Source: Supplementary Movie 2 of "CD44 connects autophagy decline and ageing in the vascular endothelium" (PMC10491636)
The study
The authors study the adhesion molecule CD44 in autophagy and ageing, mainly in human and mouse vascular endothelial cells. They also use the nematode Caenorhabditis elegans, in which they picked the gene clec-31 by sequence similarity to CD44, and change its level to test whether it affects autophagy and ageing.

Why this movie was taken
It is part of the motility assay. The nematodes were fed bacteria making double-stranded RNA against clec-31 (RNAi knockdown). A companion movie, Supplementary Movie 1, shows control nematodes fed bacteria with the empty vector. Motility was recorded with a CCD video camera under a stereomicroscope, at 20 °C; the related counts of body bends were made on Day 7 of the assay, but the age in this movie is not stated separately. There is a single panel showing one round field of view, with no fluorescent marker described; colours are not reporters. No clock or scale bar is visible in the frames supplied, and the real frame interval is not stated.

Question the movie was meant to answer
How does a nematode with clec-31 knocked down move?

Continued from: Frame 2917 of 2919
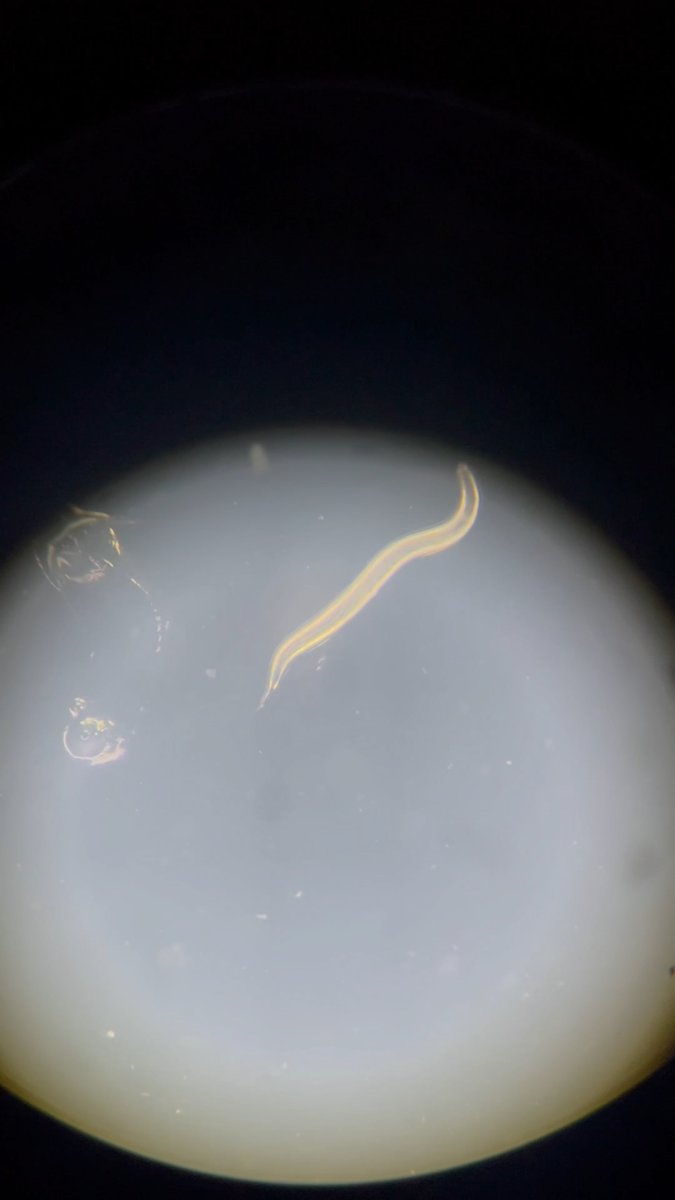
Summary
The worm crawls by contracting dorsal and ventral body-wall muscle alternately and passing each bend along its body. In other worms, head motor neurons start the bends, B-type neurons carry them tailward and A-type neurons carry them headward.

From frames 1 to 925 this worm crawls forward, taking about 210–300 frames per cycle. The bends drift tailward against the debris, so roughly a third to under half of each wave is lost as slip. By about 1159 it has paused and its body flattens while the head still moves. From about 1221 to 1291 the bends run headward without moving it far, an abortive reversal. It then reverses properly from about 1430, at about twice its forward pace. A hairpin turn follows (1657–1701), and the worm leaves in nearly the opposite direction. Steady crawling returns by 2035, at about 205 frames per cycle.

The next cycles lengthen to about 275 and 300 frames, and a second pause begins by 2593. Slow head swings resume with only brief propulsion, and a head bend spreads weakly into the anterior by 2917. Jumps of the whole field are plate or camera movements.

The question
The movie answers this partly. It shows clearly that this clec-31 RNAi worm has a varied but intermittent motor repertoire: forward undulation (frames 1 to about 1081 and 1789–2532), reversal (about 1430–1600), a deep turn (about 1600–1789) and two pauses (about 1100–1430 and from about 2532). Strong bends return after the first pause, so lasting paralysis is unlikely.

The companion control movie shows one worm that stays beside the same debris almost throughout: its body centre shifts by at most about an eighth of a body length in the roughly 250-frame stretches compared, against nearly 30% here during early crawling. So this knockdown animal is the more mobile of the pair. With one animal each, no known frame interval, and exact age and knockdown efficiency not given, that is an impression and not a measured effect. The movie contains no readout of autophagy. The reported body-bend counts are needed.

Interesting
1. Head movement outlasts propulsion in the first pause and returns without much propulsion in the second (2675–2917). Drive to B-type neurons may fall while head circuits stay active, as in normal dwelling, or coupling may weaken with age. In other worms, head oscillations persist after the premotor interneurons or ventral-cord motor neurons are removed (PMC5780044), so the two can separate. I am confident of the behaviour but not its cause. Calcium imaging of SMD and B-type neurons, in control and RNAi animals of several ages, would test this.

2. The first pause contains a weak headward wave, then ends in a full reversal and deep turn, followed by a rhythm as fast as any before (2035). The pause may therefore be a contest between forward and backward circuits rather than exhausted muscle. I am moderately sure. Imaging AVA, or activating body-wall muscle optogenetically during pauses, could separate the two.

3. The cycle lengthens stepwise from about 205 to 300 frames before the second pause, and the later head swing implies more than 350. Slowing might foretell pausing, but no such trend preceded the first pause, so my confidence is low. Long timed recordings of many worms, with neuron- or muscle-specific clec-31 knockdown, would test it.

